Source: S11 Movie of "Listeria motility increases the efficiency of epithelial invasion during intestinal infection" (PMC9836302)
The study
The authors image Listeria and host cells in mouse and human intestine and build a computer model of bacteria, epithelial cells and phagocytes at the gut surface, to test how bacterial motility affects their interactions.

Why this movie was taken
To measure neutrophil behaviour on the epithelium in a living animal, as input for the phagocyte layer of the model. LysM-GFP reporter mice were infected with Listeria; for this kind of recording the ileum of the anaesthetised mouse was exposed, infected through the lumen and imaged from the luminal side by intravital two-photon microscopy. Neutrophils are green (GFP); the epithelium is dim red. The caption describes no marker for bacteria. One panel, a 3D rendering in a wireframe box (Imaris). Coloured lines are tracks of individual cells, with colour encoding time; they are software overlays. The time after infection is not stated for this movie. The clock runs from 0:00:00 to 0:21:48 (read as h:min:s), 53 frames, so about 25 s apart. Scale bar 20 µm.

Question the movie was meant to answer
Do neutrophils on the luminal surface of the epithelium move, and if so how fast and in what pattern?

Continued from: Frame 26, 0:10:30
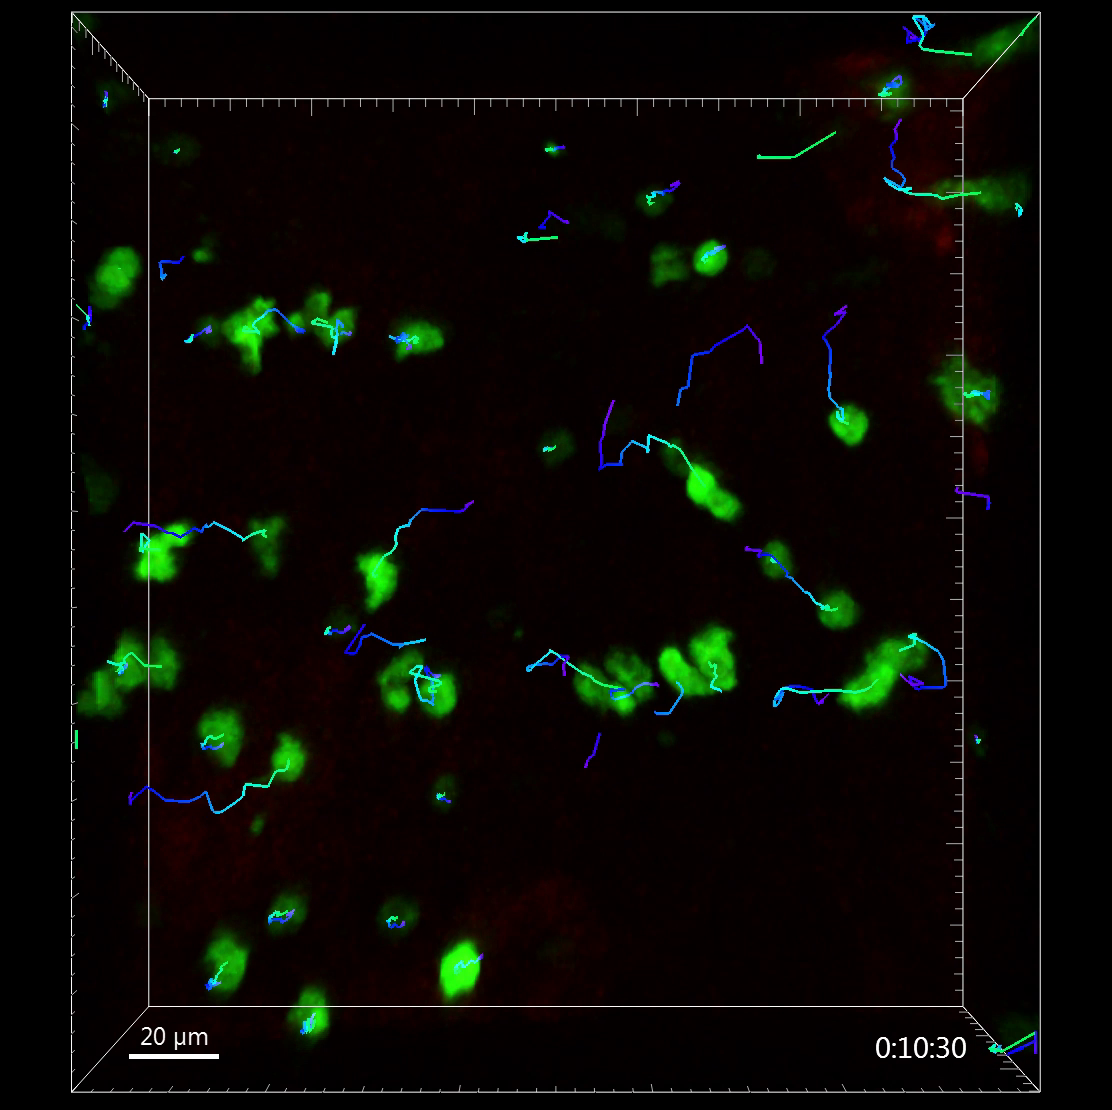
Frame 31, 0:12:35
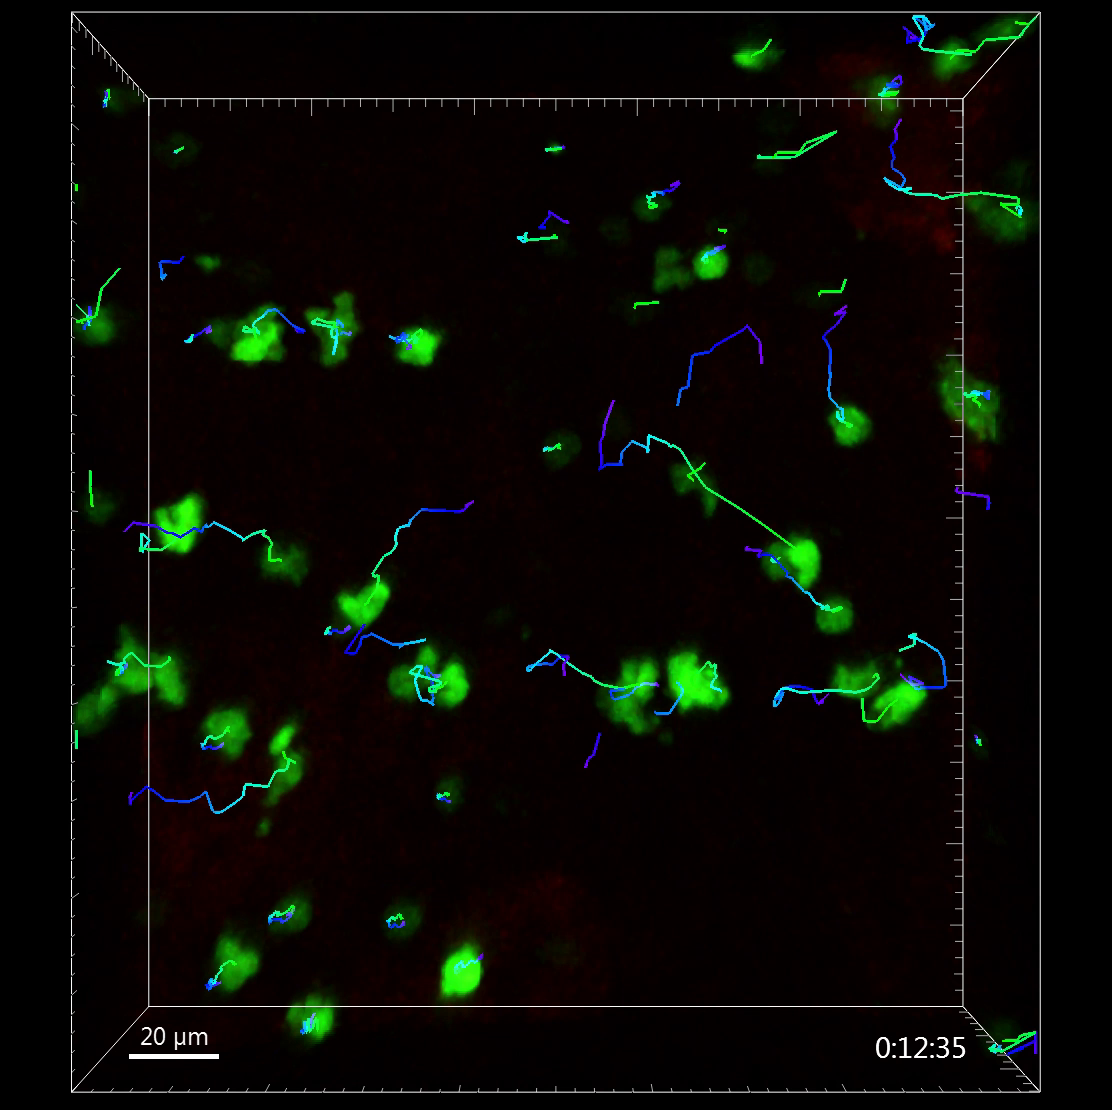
Neutrophils here can make fast, straight runs, but these end quickly. The central crawler stretched and covered about 22 µm in 75 s (roughly 18 µm/min), the fastest clear run so far, with a tapered front leading. By about 11:20, in mid-run, its front met the stationary partner that the former straight runner had left behind; the crawler kept going, then rounded and nearly stopped beside that cell. Contact therefore did not halt it at once, though it may have helped end the run; a spontaneous loss of polarity would look similar. The dim neutrophil that had followed it did not keep up: it rounded where the run began and then extended a thin process.

To the right, the stretched mass split, confirming two neutrophils. The brighter moved about 10 µm away, turned, and rejoined its partner within two minutes, so separation need not mean dispersal. The cleft in the central pair closed as the cells reshaped, again favouring overlapping protrusions over engulfment.

The lower-left crawler stalled, its body thinning into lobes, while cells near the lower edge stayed put.

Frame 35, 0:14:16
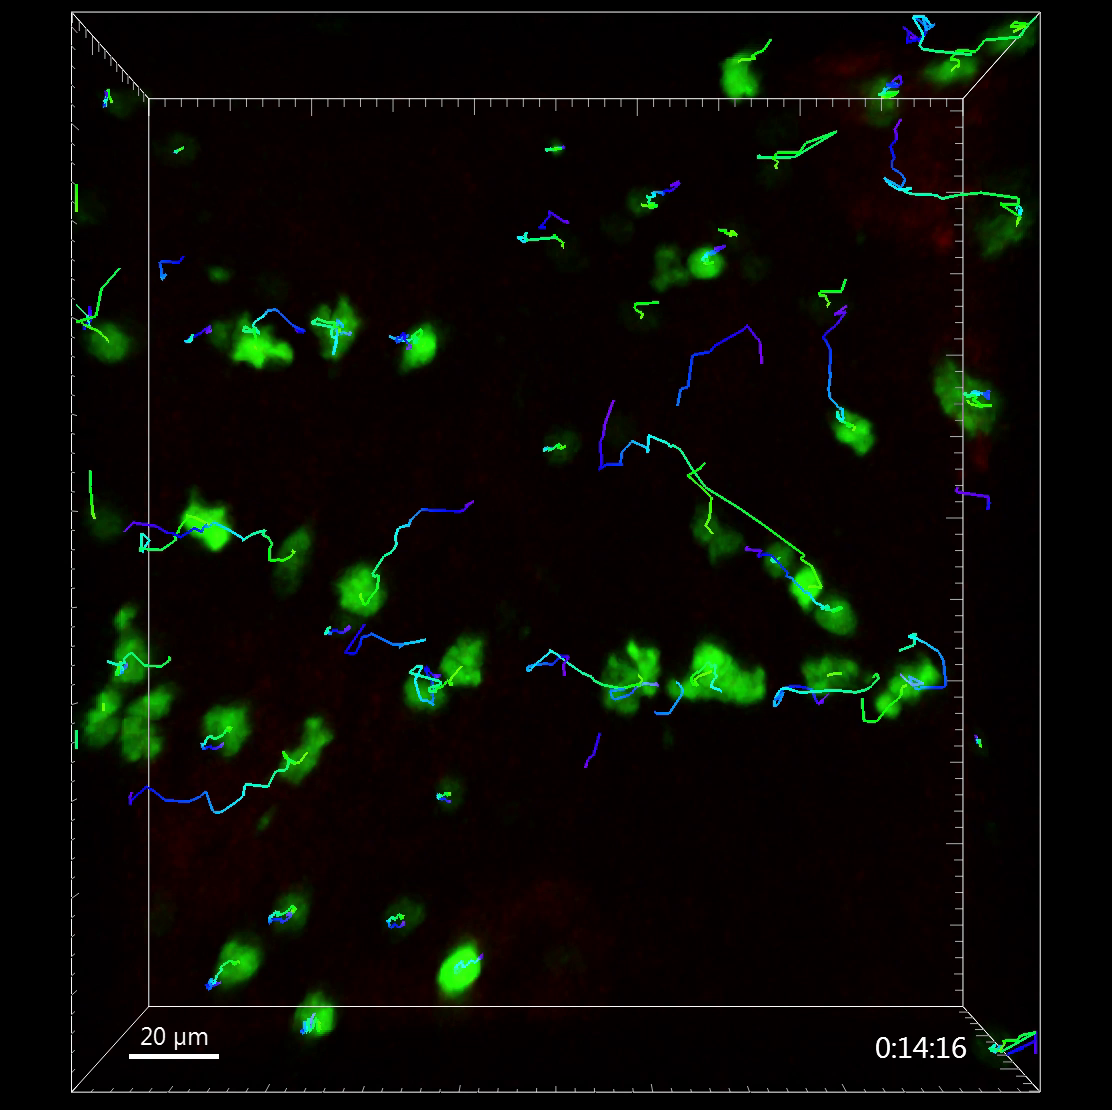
Neutrophils touch and part without committing to each other, and contact does not reliably fix a cell in place. The central crawler re-extended away from the stationary cell it had stopped beside, pressed against the stalled former runner by 13:26, then shortened, a net gain of about 6 µm. Leaving one contact and making the next shows that touching a still neighbour does not hold it.

The dim neutrophil left behind stretched and travelled about 13 µm (roughly 8 µm/min) on its own heading, so the two no longer move as a pair. The pair that had rejoined on the right has parted again, leaving a clear gap, while their neighbour spread toward them. At the left edge, a lobed mass resolved into at least three bodies.

The lower-left crawler regathered its thinned lobes and advanced about 5 µm. Cells near the lower edge again barely moved.

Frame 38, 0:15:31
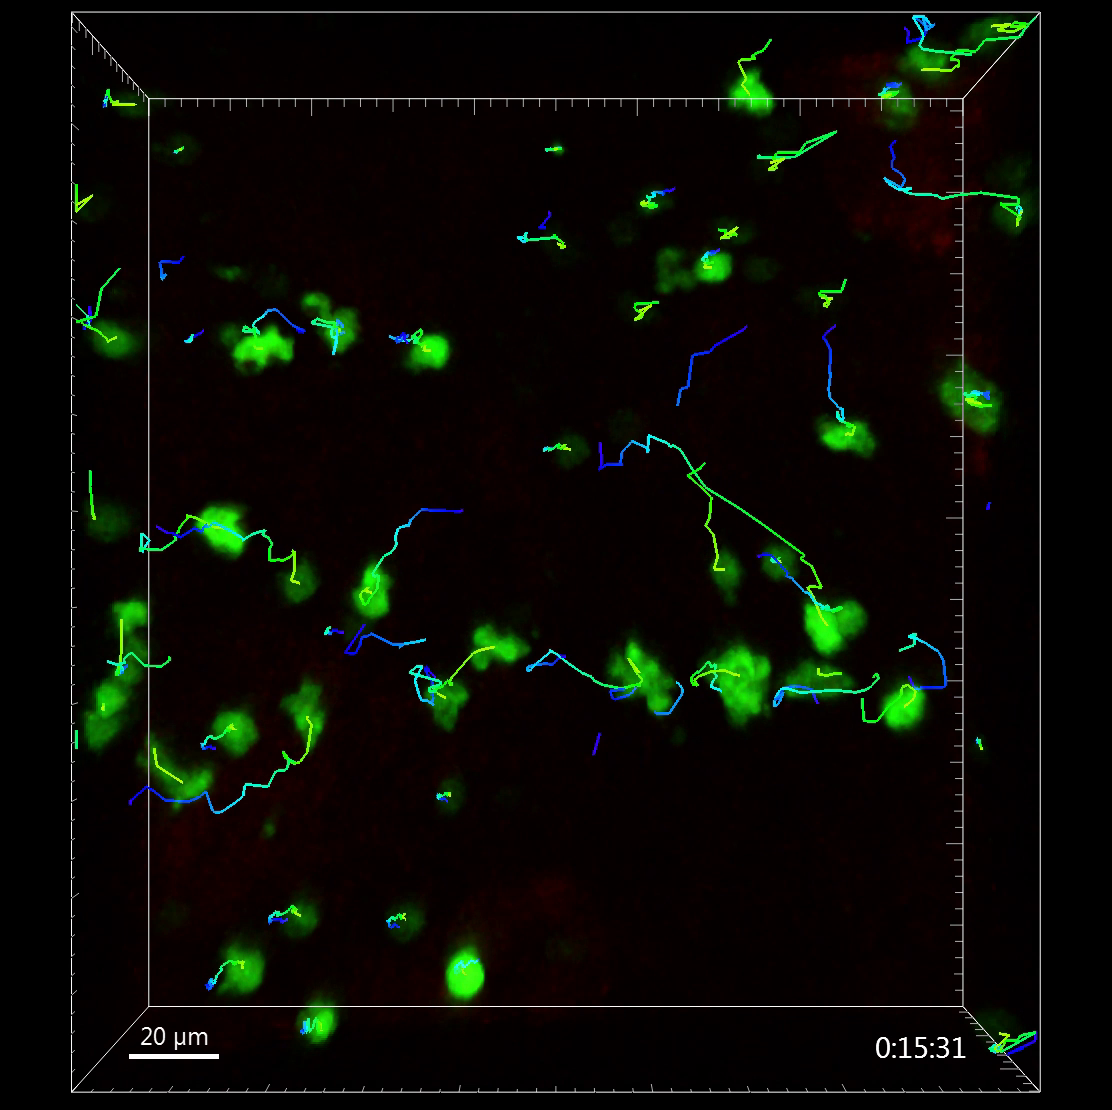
Contact between neutrophils seems to redirect or merely coincide with movement here, not end it. The central crawler slid along the flank of the stalled former runner, covering about 10 µm (roughly 8 µm/min), while that cell shifted only 2–3 µm. They now lie side by side, though the crawler could be passing at a different depth. The former runner's old partner stayed where it was, behind the crawler's rear. The dim neutrophil that had followed the crawler continued about 7 µm, then shortened and stalled in the last 25 s.

At the left edge, one of the three bodies peeled away, stretched and crawled about 15 µm (roughly 12 µm/min). In the pair below and left of centre, the brighter cell led with a lobe and moved about 9 µm clear of its partner.

The lower-left crawler turned sharply and advanced about 9 µm, so its long, fairly straight course has also broken. In the row right of centre, a lobed body raised one lobe, withdrew it and stretched the opposite way. One cell replacing its front would look like this, but two neutrophils had merged there earlier, so each may have made one of the lobes. Cells near the lower edge again barely moved.

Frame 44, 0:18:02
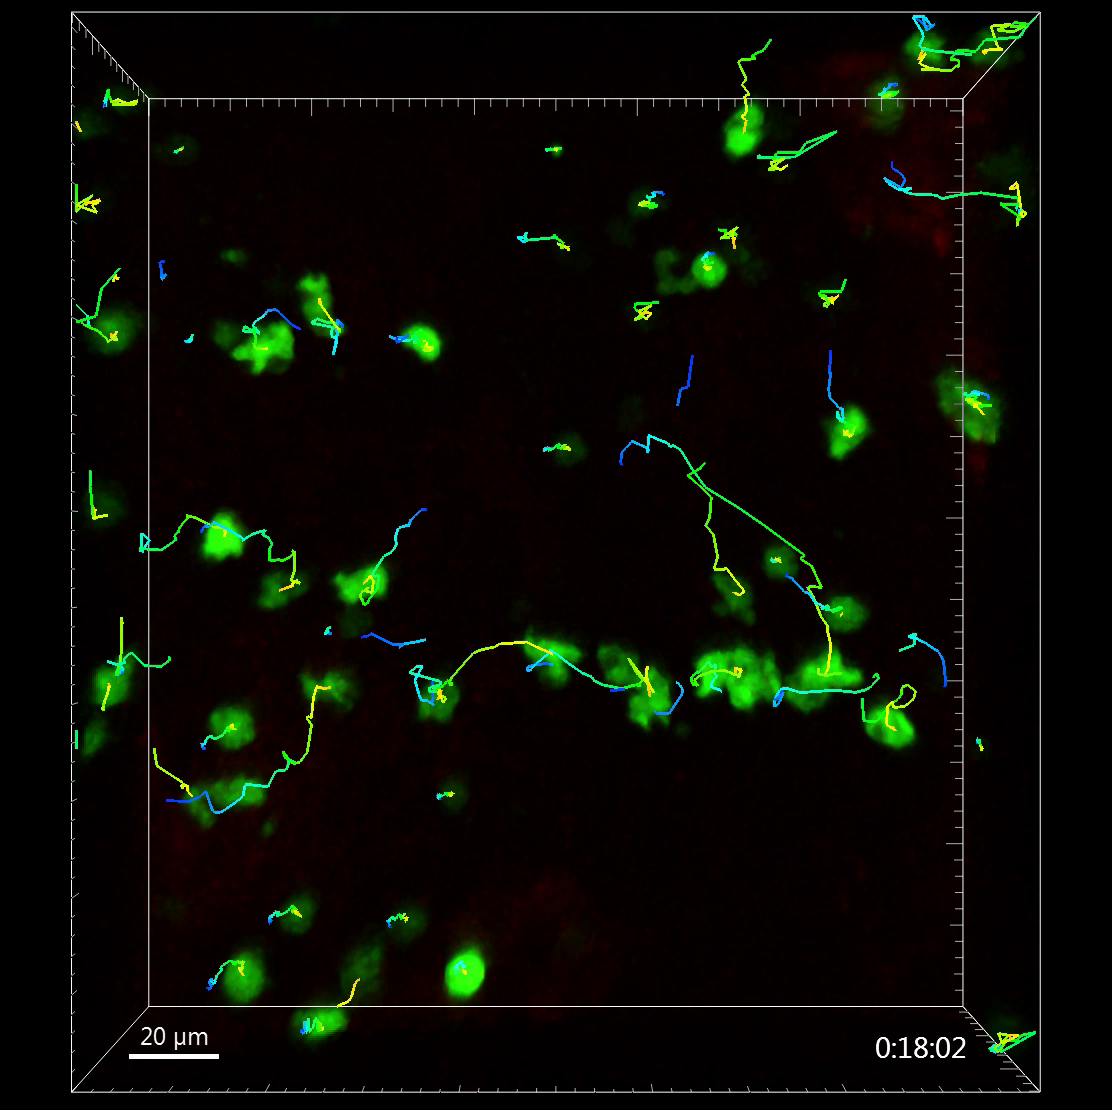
A loose row of neutrophils right of centre, whose cells were already aligned but spaced apart at the start, is filling in through individual arrivals rather than mass convergence. GFP-positive area there rose by about a fifth, partly because cells spread. The central crawler passed the stalled former runner, which stayed behind rounded, and stretched onward about 10 µm (roughly 4 µm/min). It reached a dimmer cell in the row by 17:12, then spread sideways. The lobed mass beside it broadened toward it, nearly closing the gap, while the cell that had left the pair below and left of centre crawled about 11 µm toward the other end. A shared attractant or a surface groove could explain this, but the rightmost cell pushed out a lobe and edged away.

Elsewhere cells dispersed: the group at the left edge thinned as its members crawled off or left the imaged volume. Near the top, a bright neutrophil that entered after about 12:10 has advanced some 17 µm with little turning (about 3 µm/min), so slow, steady crawling also occurs.

At the lower edge, a dim neutrophil emerged beside a stationary cell from about 16:46 and stretched about 12 µm away. Crawling is therefore possible there; the immobile neighbours are probably in a different state or depth.

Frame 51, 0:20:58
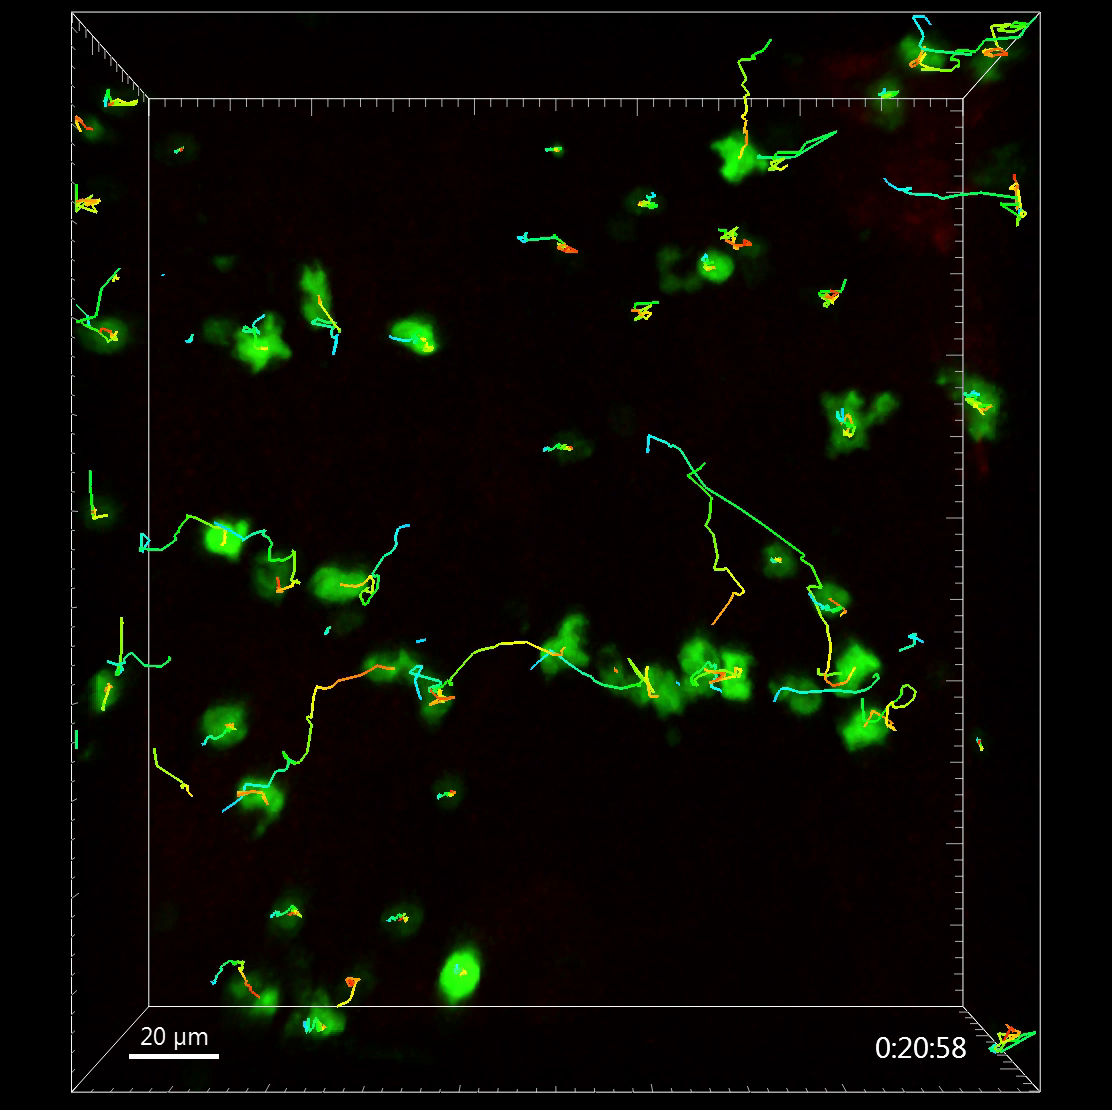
The row of neutrophils right of centre gained another member without tightening into one focus, so a shared cue or surface feature is plausible but a swarm is not established. The dim neutrophil that had once followed the central crawler stretched about 10 µm down to the lobed mass and merged with its outline by 20:08. The lower-left crawler, after its sharp turn, ran about 15 µm (roughly 5 µm/min) toward a cell beyond the row's other end. The rightmost cell, which had edged away, came back about 6 µm and touched the central crawler. That crawler shifted off its dimmer neighbour, and the gap to the lobed mass reopened.

The upper right former runner spread from compact to several lobes, one branching outward, with almost no net travel: probably active protrusion without a dominant front, so stalled cells are not inactive.

Near the lower edge, a neutrophil that had only crept a few micrometres since the start became irregular and moved about 6 µm in three minutes, so slow cells can speed up. The bright oval cell near it has stayed within about 1 µm of one spot for ten minutes.

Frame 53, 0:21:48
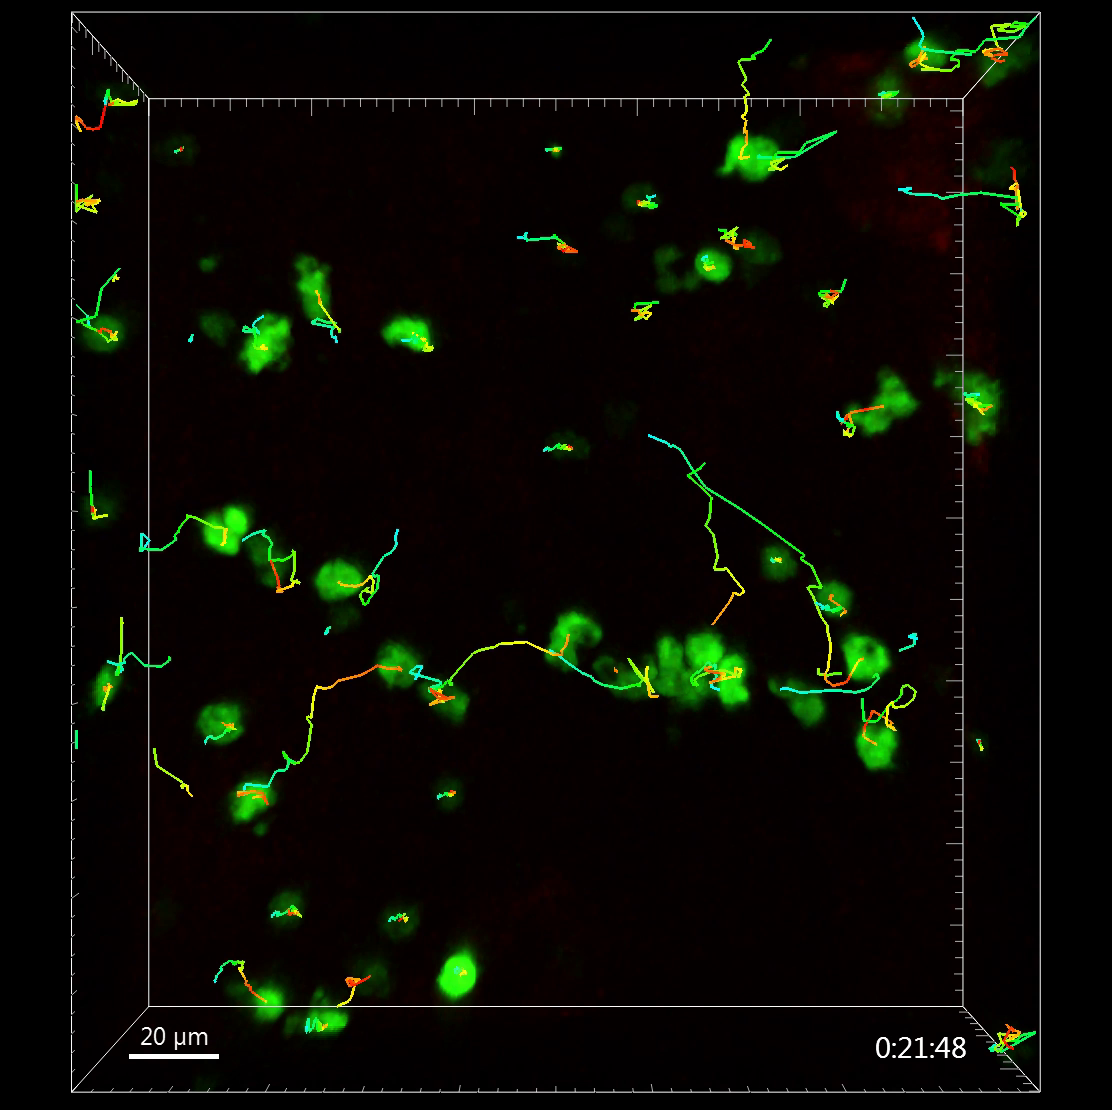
The upper right former runner has resolved its competing protrusions: the branch that projected outward thickened, then drew the body after it, moving the cell about 7 µm in 50 s. A lobe on a stalled neutrophil can therefore become a lasting front, as actin growth there probably outcompetes the others.

The row right of centre still does not tighten into one focus. The rightmost cell left the central crawler again, by about 5 µm, and the lower-left crawler rounded and stalled short of the cell it was nearing. The lobed mass has spread into at least three distinct bodies. The central crawler now encloses a small dark gap and another cell has curled into a hook, but without labelled bacteria neither shows uptake.

Over 22 minutes, many neutrophils here moved in short runs of roughly 4–18 µm/min, broken by turns, stalls and brief contacts, while others crept slowly or stayed put. The two longest-travelled cells ended about 80 and 65 µm from where they were first seen. Most cells probably search the surface locally, and a few carry that search over several cell lengths.

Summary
In this infected ileum, neutrophils had already been recruited at 0:00, with about forty LysM-GFP cells lying mostly singly. Crawlers made short amoeboid runs, probably driven by actin protrusion in front and myosin contraction behind, broken by stalls and changes of front. The central crawler ran at 0:00–1:15, stalled and turned until about 8:50, made its fastest run at 10:30–11:45, then moved on to reach a row of cells by 17:12. It ended about 80 µm from its start, and the lower-left crawler about 65 µm from where it was first seen.

Contacts formed and dissolved throughout (2:06–21:48) without a compact swarm. A dim neutrophil crawled up to the central crawler by about 5:02, trailed it until about 10:30, then went its own way. Neutrophils entered at the left edge around 10:30 and had mostly dispersed by 18:02. Several round cells showed only shared drift of a few micrometres, yet others crept slowly or later moved (16:46–21:48).

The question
Yes, many of these neutrophils move. Crawlers cover roughly 4–18 µm/min during runs, in fairly straight segments joined by turns and pauses. Pauses lower the average: the central crawler's path, sampled every one to three minutes, averages about 5 µm/min. Others creep at 2–3 µm/min or stay nearly still. The 0:00–1:15, 2:56–4:37 and 10:30–11:45 intervals show runs most clearly, and the tracks at 15:31 and 21:48 show the varied paths.

The movie answers this partly. Overlapping cells, ended tracks and steps that follow no clear cell make automated speeds uncertain, and my speeds are estimates from selected cells. The dim epithelium does not establish that every cell lies on the luminal surface. Without an uninfected comparison or labelled bacteria, it cannot show what drives the movement.

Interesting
1. *Mobile and stationary states.* Crawlers pass round cells that only drift, yet some cells switch state. The stationary ones may be weakly stimulated, held by adhesion, or at another depth; in chemically injured mouse colon, neutrophils within the lamina propria were largely immotile (PMC9802210). I am confident of the difference, unsure of its cause. Longer recordings with labelled epithelium and vessels, plus Ly6G and viability labels, would separate location, identity and state.

2. *A row without a swarm.* Several cells were already aligned right of centre at 0:00. Between about 16:00 and 20:08 the row filled in modestly, as cells arrived from different sides and one moved off and back. A surface groove or a weak attractant could guide them; chance is possible. Confidence is low. Mapping surface relief, randomizing tracks and blocking leukotriene B4 receptors would test these.

3. *Competing fronts and transient gaps.* Lobes withdrew or became lasting fronts (20:58–21:48), and cells briefly curled around gaps (4:37, 21:48). Protrusion competition is likely; uptake is unproven. An actin reporter with fluorescent Listeria, imaged faster, would distinguish them.

